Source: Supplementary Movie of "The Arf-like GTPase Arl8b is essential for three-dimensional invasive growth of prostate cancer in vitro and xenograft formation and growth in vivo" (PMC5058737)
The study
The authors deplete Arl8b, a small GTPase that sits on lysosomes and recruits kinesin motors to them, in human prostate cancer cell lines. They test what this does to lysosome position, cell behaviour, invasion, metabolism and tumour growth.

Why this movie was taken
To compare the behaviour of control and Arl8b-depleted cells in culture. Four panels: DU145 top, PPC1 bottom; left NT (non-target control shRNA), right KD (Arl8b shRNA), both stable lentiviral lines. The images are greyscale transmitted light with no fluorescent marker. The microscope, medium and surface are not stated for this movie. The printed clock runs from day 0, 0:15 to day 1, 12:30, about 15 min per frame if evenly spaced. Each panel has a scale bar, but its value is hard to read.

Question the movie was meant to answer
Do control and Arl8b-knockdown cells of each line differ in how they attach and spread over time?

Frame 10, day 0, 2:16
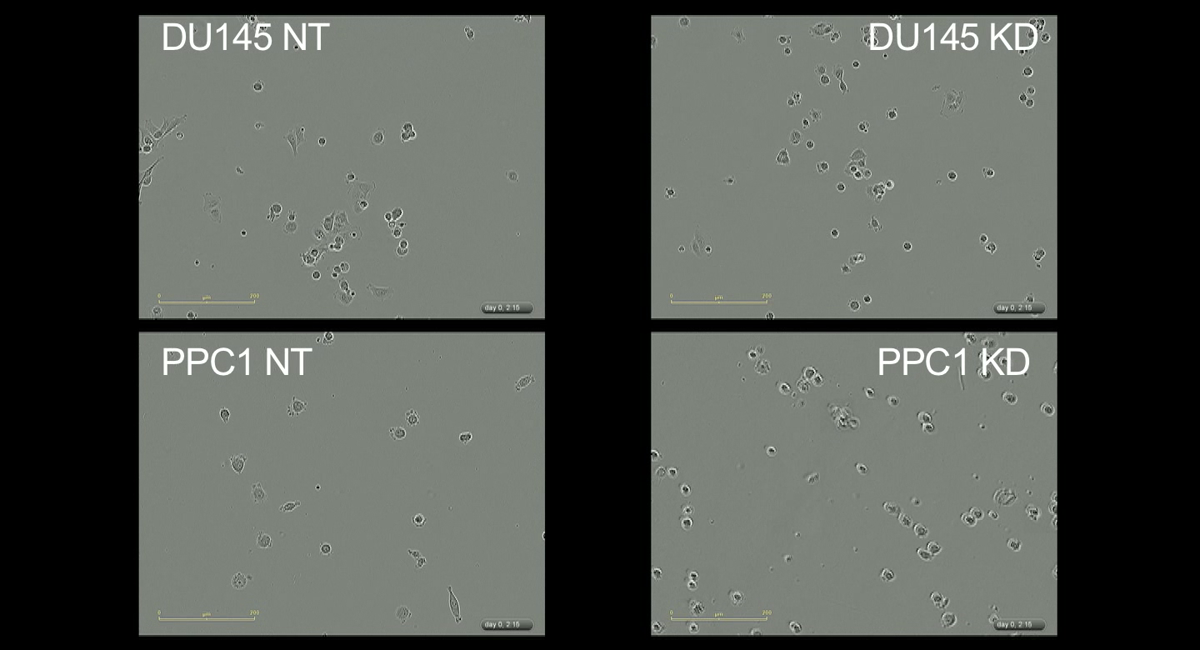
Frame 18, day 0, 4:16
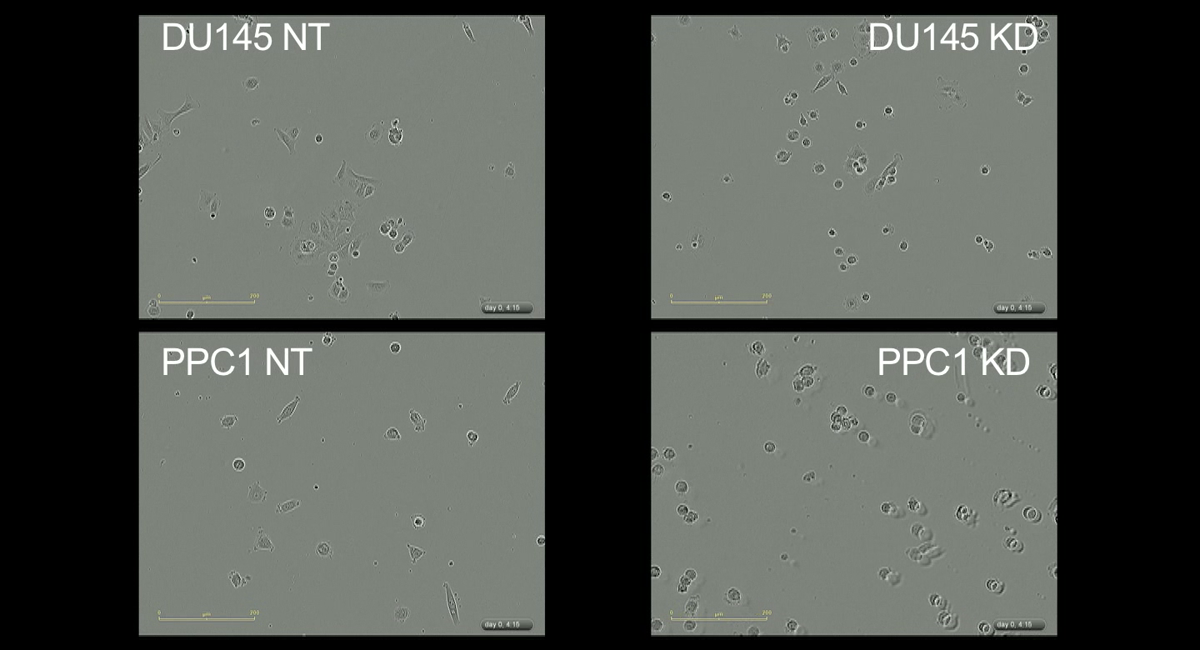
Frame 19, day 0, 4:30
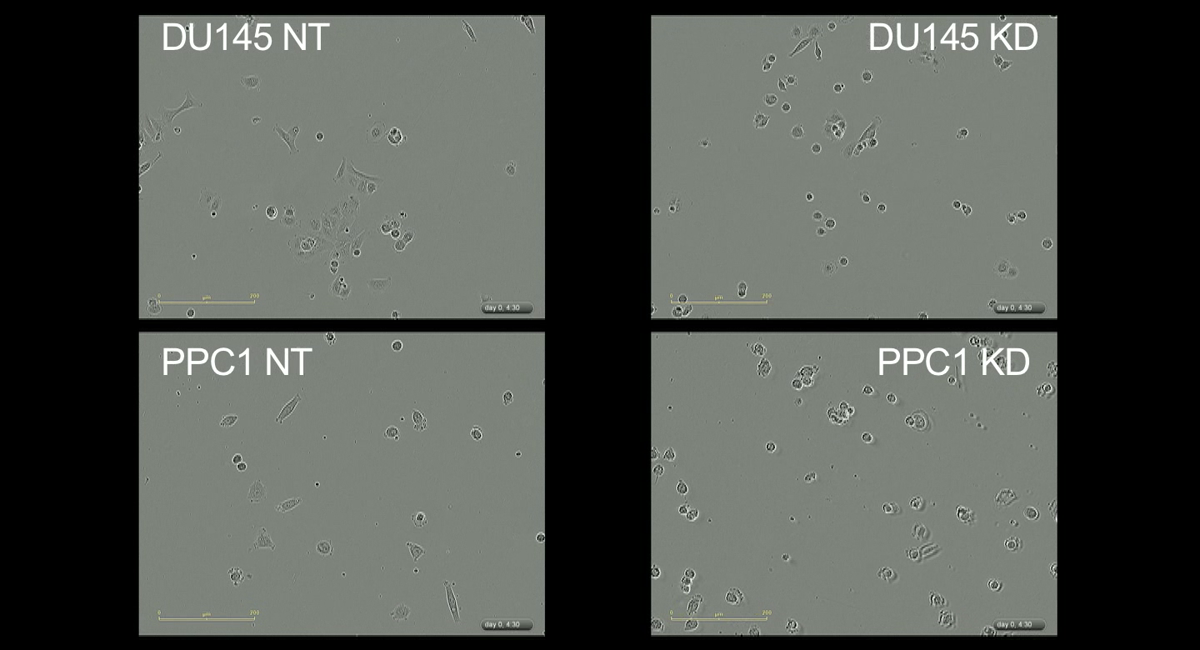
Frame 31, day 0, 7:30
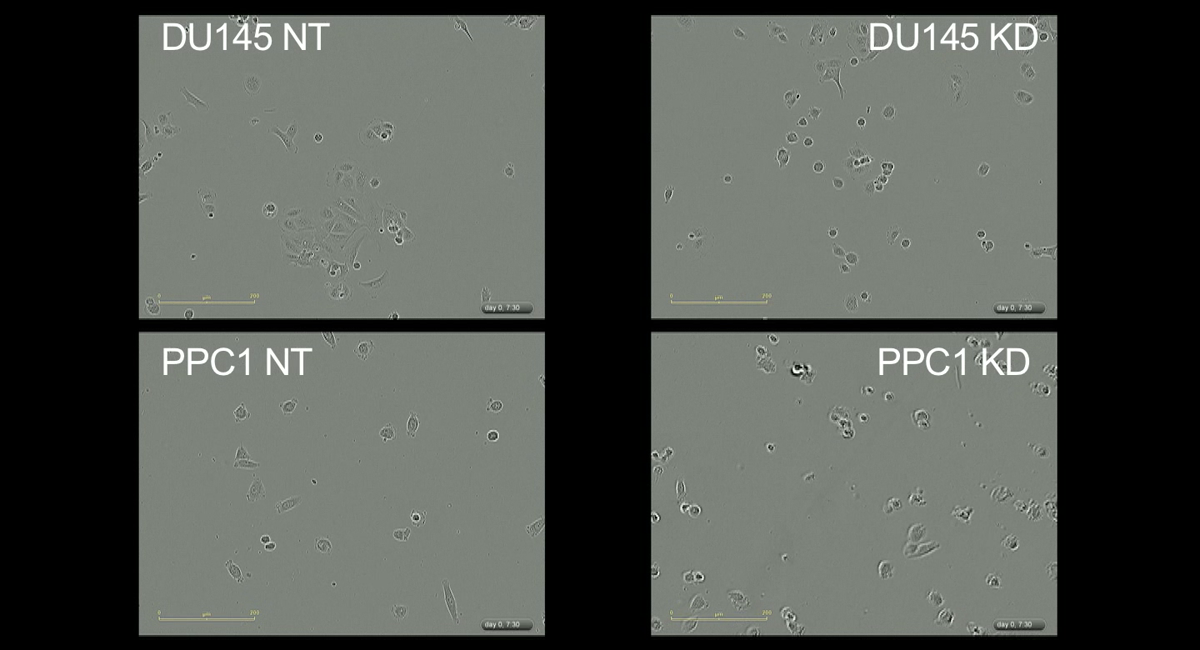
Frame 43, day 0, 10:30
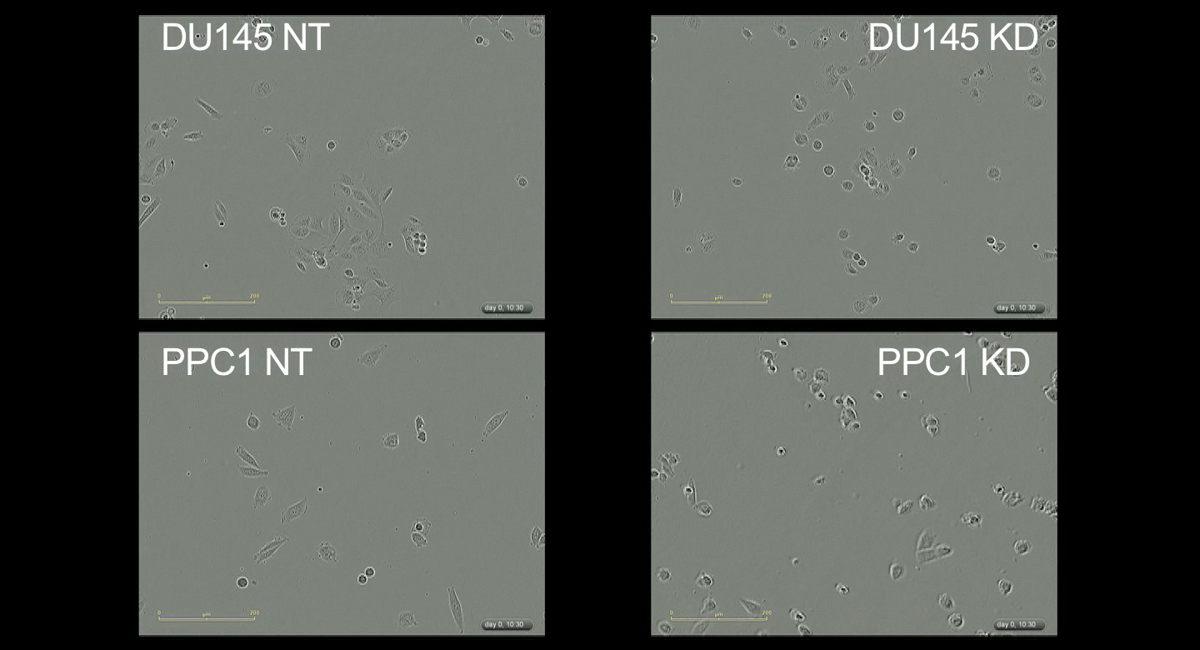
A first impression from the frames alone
Slow first spreading but fast post-mitotic respreading in the same depleted populations. Seen: many depleted cells stay round for many hours after seeding, but tracked depleted daughters in both lines flatten within roughly 15 minutes to two hours of division. Established: daughters can reuse retraction fibres and residual integrin contacts. Inference: Arl8b may matter for building the first contacts (for example integrin or membrane delivery), a step that mitosis does not fully reset. Survivor bias is the main rival, since only cells that already attached well are seen dividing from a spread state.

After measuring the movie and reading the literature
Depleted cells attach slowly but mostly respread promptly
In one prostate cancer line, cells lacking the lysosome protein Arl8b were slow to flatten after seeding, yet 19 of 22 scored divisions (25 of 27 in controls) gave two flat daughters within two hours; a second line had too few divisions to decide, and the cause is untested.

A cultured cell flattens after seeding from suspension, and again after each division, when it rounds up without fully letting go. The first reader suggested that Arl8b-depleted cells are slow at the first and quick at the second. The decisive tests (replating the same cells, integrin labelling, shRNA-resistant Arl8b) cannot be run on this movie, so what follows is timing, not mechanism.

Panels were registered around a blank frame and field jumps. Among cells still round at frame 6, median clock time to flattening was 3.75 h in DU145 control (n=14) and 6.75 h in knockdown (n=16), p=0.041 after removing near-duplicate cells; in PPC1, 2.25 h (n=9) against 6.25 h (n=11, only four seen to spread). This agrees with the paper's unquantified Supplementary Figure S3.

Divisions from spread mothers were then scored in shuffled order, though labelled strips had been seen before, so blinding was imperfect. In DU145, both daughters were flat within 2 h in 19 of 22 knockdown and 25 of 27 control divisions, medians 67.5 and 75 min. The ratio, 0.9 (0.67-1.25), makes a doubling unlikely. In PPC1 the counts were 6 of 7 and 25 of 25, medians 60 and 45 min; a modest delay there is not excluded. Three knockdown and two control DU145 divisions took 2.5 h or more.

Control daughters also respread quickly, so the contrast belongs to adherent cells in general. The known account is that daughters refill the mother's footprint along retraction fibres (PMC7614879), which could hide a defect in making first contacts. No contacts are resolved here.

Selection is the chief rival. I therefore looked for divisions of mothers that had stayed round for hours. Three new DU145 knockdown cases gave about 1-1.25 h, about 1.5-1.75 h, and one not clearly flat by 3 h: too few, and mixed. In PPC1 knockdown none of 30 candidates inspected was a clear division, so only late, well-spread cells inform that line. Mother phase contrast did not track respreading in DU145 knockdown (rho 0.01) but weakly did in control (rho 0.33, p=0.09). Most knockdown divisions are late, on conditioned plastic, though four earlier ones took 45-60 min. Each condition is one field.

The paper reports the slow first spreading but not respreading, and I found no print comparison for Arl8b. What is left as new is a modest count in one line, most likely a known principle in a new perturbation.

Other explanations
1. Survivor bias (about 0.3): the main set admits only mothers that looked spread. Tested in a check with mothers round for hours: in DU145 KD two of three new divisions flattened within 2 h and one had not by 3 h, which neither excludes nor proves bias. In PPC1 KD, none of the 30 split candidates inspected (of 58; through frame 72) was an unambiguous division, while PPC1 NT divided from frame 15: selection there is strong. Mother phase contrast did not track respreading in DU145 KD (rho 0.01, n=20), but weakly did in NT (rho 0.33, p=0.09, n=27).
2. Time or conditioning (about 0.15): 15/22 DU145 KD and 7/7 PPC1 KD divisions are after frame 98. Against: four DU145 KD divisions at frames 25, 54, 72 and 74 took 45-60 min. Loose pairs seen after the frame-100 plate movement stayed round for hours in KD and NT, but may be dying.
3. Handling or well differences at seeding (about 0.1): one field per condition, clumps and shadowed optics in PPC1 KD. Against: two lines agree.
4. Scoring or tracking artefact (under 0.05 for DU145, higher for PPC1 KD): imperfect blinding, near-duplicate cells, field jumps.

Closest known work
Nearest opened: PMC7614879 (passages), which times post-mitotic respreading in MCF10A with oncogenic Ras and describes retraction fibres as memory of the mother's shape, including cells dislodged and replated in mitosis. Same: daughters use retained contacts. Different: Ras, no Arl8b, no first-attachment defect. PMC5058737 (opened): same movie, slow first spreading only. Abstracts only: PMC10104879 (mitotic integrin adhesion), PMC4949487 (mitotic focal adhesions), PMC13703789 (peripheral lysosomes at focal adhesions), PMC7591908 (Arl8b and invasion). Left as new: the DU145 count that Arl8b-depleted daughters respread like controls.

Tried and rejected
Early registrations failed on field jumps and were replaced. Automatic first-spreading durations were broken by moving cells. First-spreading counts containing near-duplicates were corrected, which weakened the DU145 p value from 0.017 to 0.041. Automatic PPC1 KD splits were rejected: clumps. Slow DU145 KD daughters as a depletion phenotype: rejected, NT has them too.

